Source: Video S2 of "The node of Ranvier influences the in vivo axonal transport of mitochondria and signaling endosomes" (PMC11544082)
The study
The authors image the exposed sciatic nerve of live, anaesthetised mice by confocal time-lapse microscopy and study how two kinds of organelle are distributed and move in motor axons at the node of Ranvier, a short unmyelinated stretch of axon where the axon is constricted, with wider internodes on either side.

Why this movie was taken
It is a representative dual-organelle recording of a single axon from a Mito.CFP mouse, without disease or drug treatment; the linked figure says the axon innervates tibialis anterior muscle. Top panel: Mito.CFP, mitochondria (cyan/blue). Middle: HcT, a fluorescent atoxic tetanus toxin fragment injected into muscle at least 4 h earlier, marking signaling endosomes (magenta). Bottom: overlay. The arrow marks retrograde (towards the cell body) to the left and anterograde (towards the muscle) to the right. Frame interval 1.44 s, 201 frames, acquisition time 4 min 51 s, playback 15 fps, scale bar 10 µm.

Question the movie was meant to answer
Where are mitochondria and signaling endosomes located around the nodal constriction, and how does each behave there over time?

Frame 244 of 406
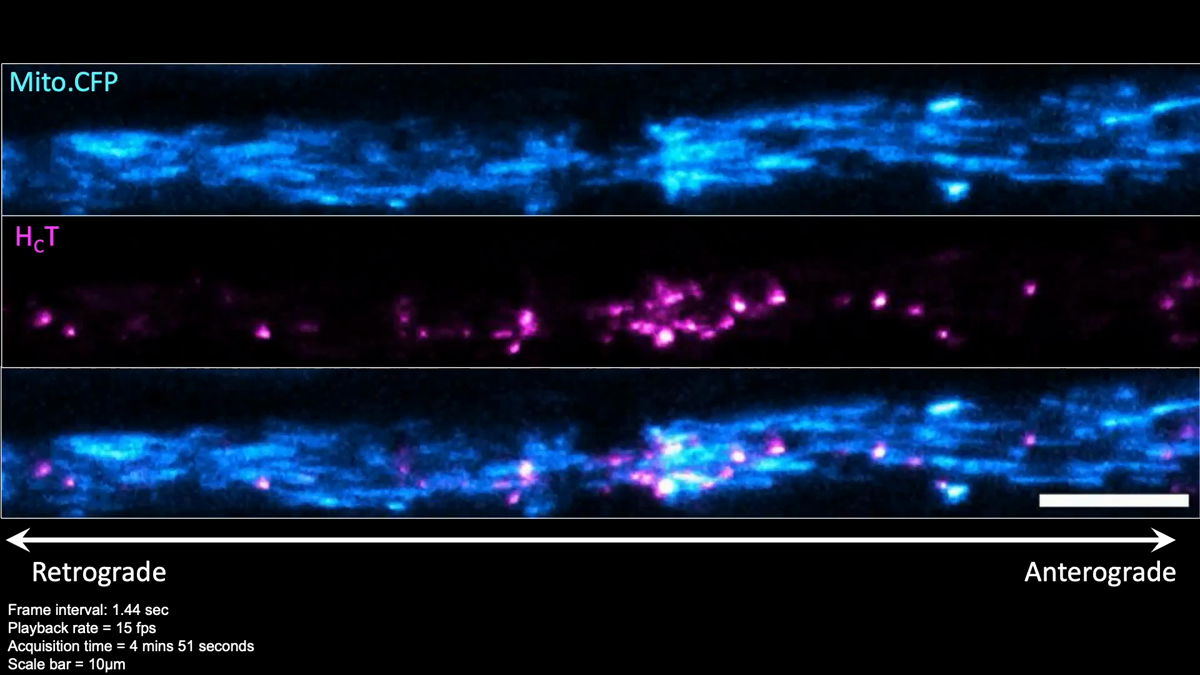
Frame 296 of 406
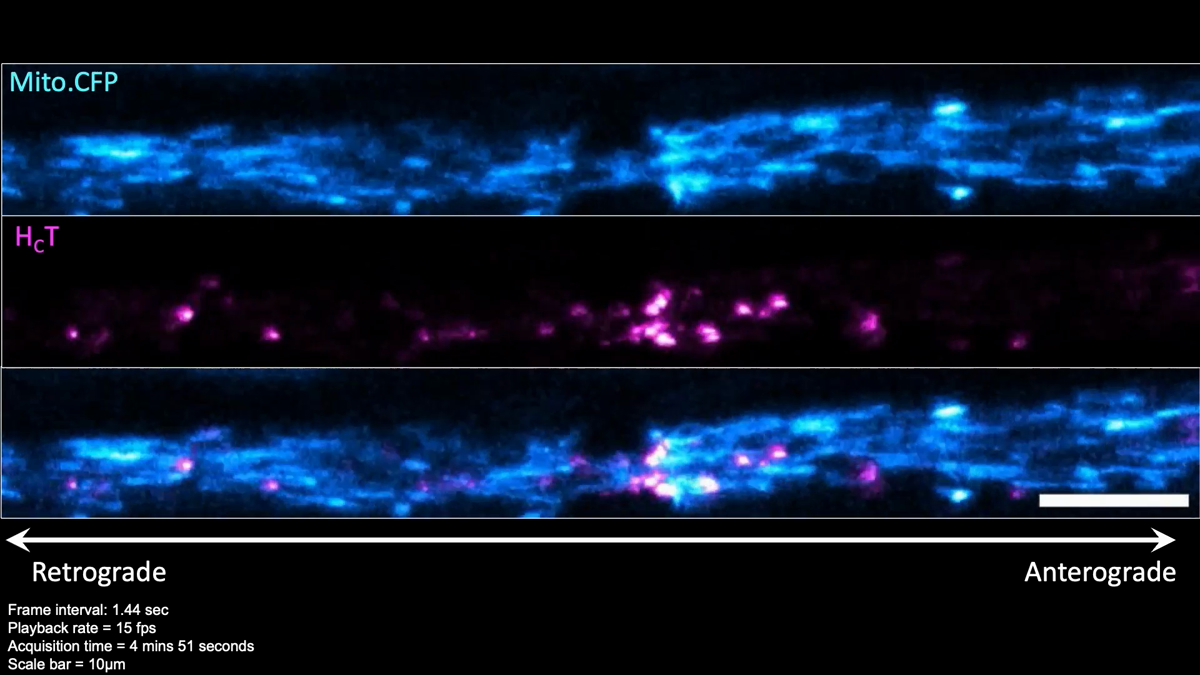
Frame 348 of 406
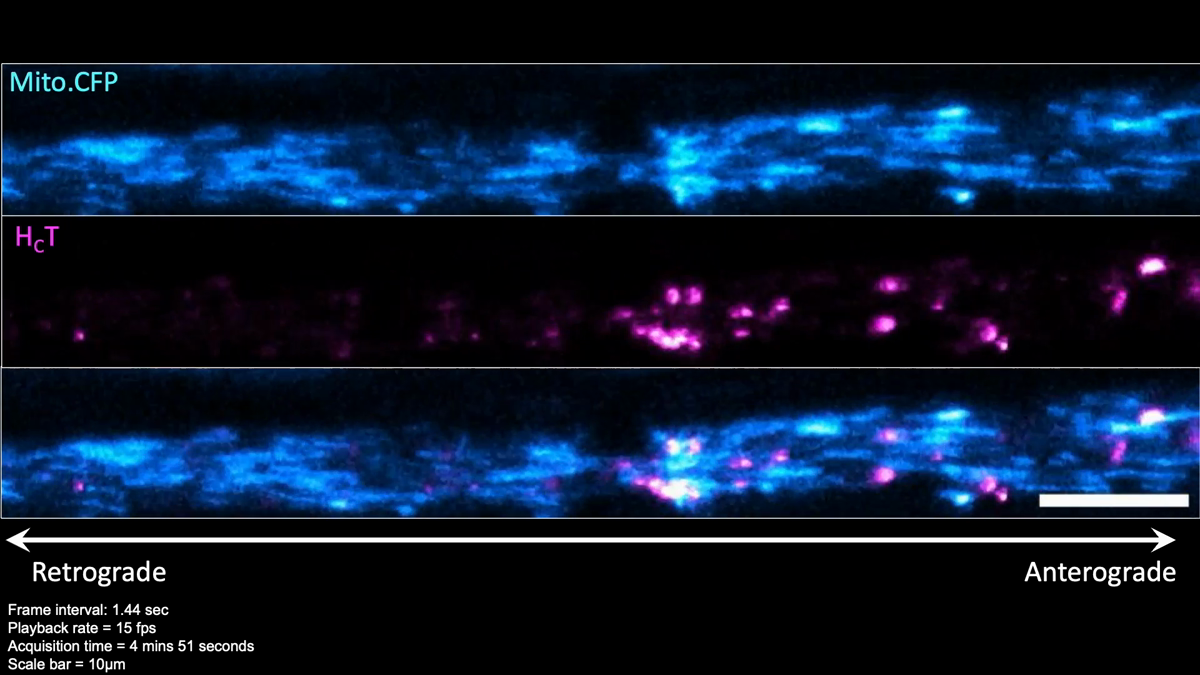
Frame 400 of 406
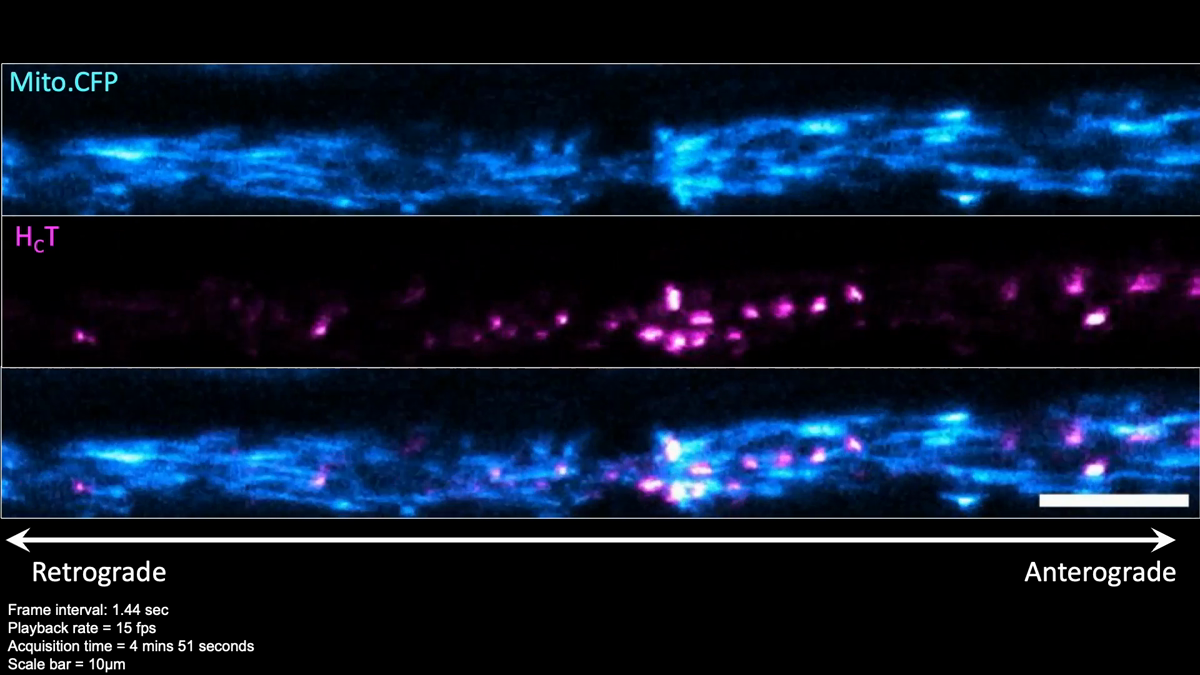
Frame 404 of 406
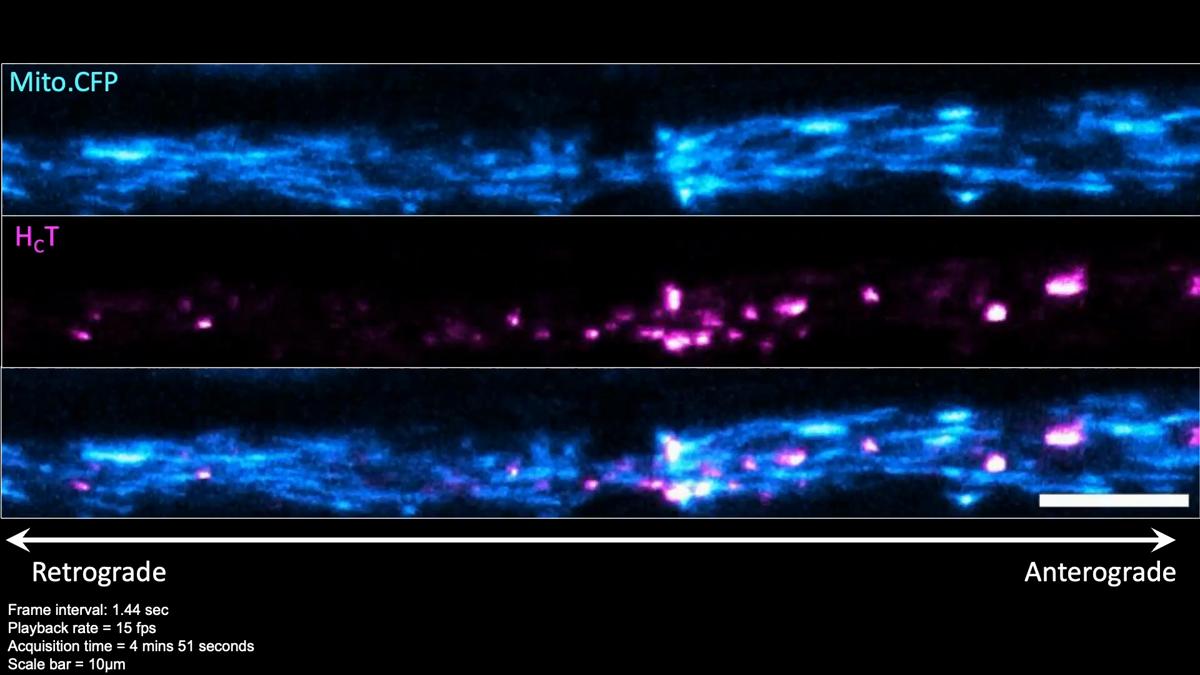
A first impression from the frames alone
Queued endosomes form a nearly evenly spaced single file along one oblique path. Seen: at frame 400 four bright puncta stand in line with similar gaps of about 2.2-2.4 µm. At frame 369 a comparable four-member file has gaps nearer 1.8-1.9 µm. The file follows the slanting route from the upper side of the axon toward the mouth that earlier streaks also followed (frames 70-81). Inference: arrivals may share one microtubule bundle and stop at regularly placed obstacles, or hold back behind a stalled neighbour. Two of the four positions are the long-lived stopping places, so the regularity could be partly inherited or chance.

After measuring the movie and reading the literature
Evenly spaced endosome "queue" is probably chance
Four transport vesicles that seem to wait in an evenly spaced line beside a node are two long-occupied parking spots plus two travelling vesicles that line up evenly in one image at a time, with no measurable sign of queuing.

Retrograde endosomes approach the muscle side of a node along converging routes, and some park there. The first reader saw four in an evenly spaced line and suggested a queue or regularly placed obstacles.

The line is there and was measured correctly: 2.30, 2.30 and 2.36 µm at frame 400, and 1.7, 2.0 and 1.8 µm at 368-369. These are bright, resolved spots.

What the line is made of changes its meaning. At frame 400 the two spots nearest the node mark long-occupied places, 2.42 +/- 0.22 µm apart; at 368 the same two are the middle pair. They supply one gap in every image. The other two members are travellers. Most acquired images are shown twice, so each regular line is one image. By 402 the gaps are 2.2, 1.5 and 4.6 µm, and by 404 the third spot has merged with the second. No distance is maintained.

Is the coincidence surprising? One of 17 images with two or more travellers has nearly equal gaps; shuffled positions do this in 16% of simulated movies, uniform ones in 7%. Two or three of 17 are roughly equal, and regular docking predicts about 14. Against my reading, the uniform model gives only 3% for three such images, and the narrowest detection bands give P near 0.06; but the images are successive and were picked by eye. With parked spots removed, 10 of 69 collinear triples are even, 14.5% against 13.8% shuffled (p = 0.43); Video S6 agrees (22 of 215, p = 0.87). Synthetic files inserted in the data are detected.

Do followers wait? Travellers with a spot close ahead stood still in 5 of 31 cases, those with free space ahead in 7 of 53. One of ten close pairs, at 395-397, stood still together. These counts are small, and 1.44 s images would miss brief waits. I also tested whether travellers regularly pass the parked spots: 14 of 43 against 12.3 expected (p = 0.32), so I do not claim it; one possible track remains.

The source paper reports distal accumulation of immobile endosomes, funnelled paths and slowing toward the node, and does not mention queues or spacing. Cargo jams are known elsewhere.

Conclusion, for this one axon: a real snapshot, best explained by chance alignment of passing and parked endosomes on a common route (about 85%, inferred). Queueing and regular docking are unsupported rather than excluded. Shared microtubule use is untested, since the movie shows one optical plane.

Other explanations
1) Followers hold back behind a stalled leader, about 8%. For: in 395-397 leader and follower, 2.6 µm apart, both stand still for one interval. Against: this is 1 of 10 close mover pairs; stillness is no commoner with a spot close ahead (5/31 vs 7/53); at 402-404 the third spot closes to 1.5 µm and merges, so no distance is kept. With these small counts a weak effect is not excluded.
2) Regularly placed obstacles or docking sites about 2.3 µm apart, about 5%. For: two lasting spots 2.4 µm apart; stalls near 850 px (frames 356-364) and 875 px (395-404); narrowest detection bands give P of 0.054-0.065 for the most even frame, and the uniform null 3% for three frames. Against: mover offsets are spread without clear peaks, and 875 does not fit a 34 px lattice from 785 (819, 853, 887).
3) Image artefact, about 2%. Duplicate playback makes each line look longer-lived than it is, but the puncta are real: drift over the last 30 images is about 2-3 px. Clipping of bright spots could hide extra endosomes inside a spot.

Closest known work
Nearest: PMC11544082 (opened), the source: same axon, distal accumulation, pausing, funnelling; it has no gap analysis or queue claim. PMC6823667 (passages opened): review; stationary cargo can obstruct moving cargo and build up stalls (citing Sood 2018, not opened), and motors can switch tracks; no spacing rule in the passages read. PMC10645962 (passages opened): cargo jams and trains on cytoskeletal highways, label-free at 50 Hz. PMC9718525 (passages opened): stationary and mobile RAB7 organelles in cortical axons in vivo. PMC7873188 (abstract only): vesicle pauses at microtubule ends. Left as new: nothing positive; only a negative gap and queue test on one axon.

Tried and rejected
General bypass of parked spots: 14 of 43 against 12.3 by time shift, p = 0.32; withdrawn. One linkage (908, 854, 804, 742, 702 px, frames 376-384, 2.0-2.9 µm/s, about 1 µm beside the parked spots) remains a possible single case. Even-gap statistic with parked puncta left in: slightly high regularity in main (p = 0.10) and mmc7 (p = 0.06); the excess vanished once persistent puncta were removed. Mito-based drift correction rejected because early y offsets up to 21 px were not trusted; the parked spot was the reference. An apparent 1.4 µm backward step of the last member (854 at 400, 874 at 402) cannot be told from 854 to 806 plus a new arrival.

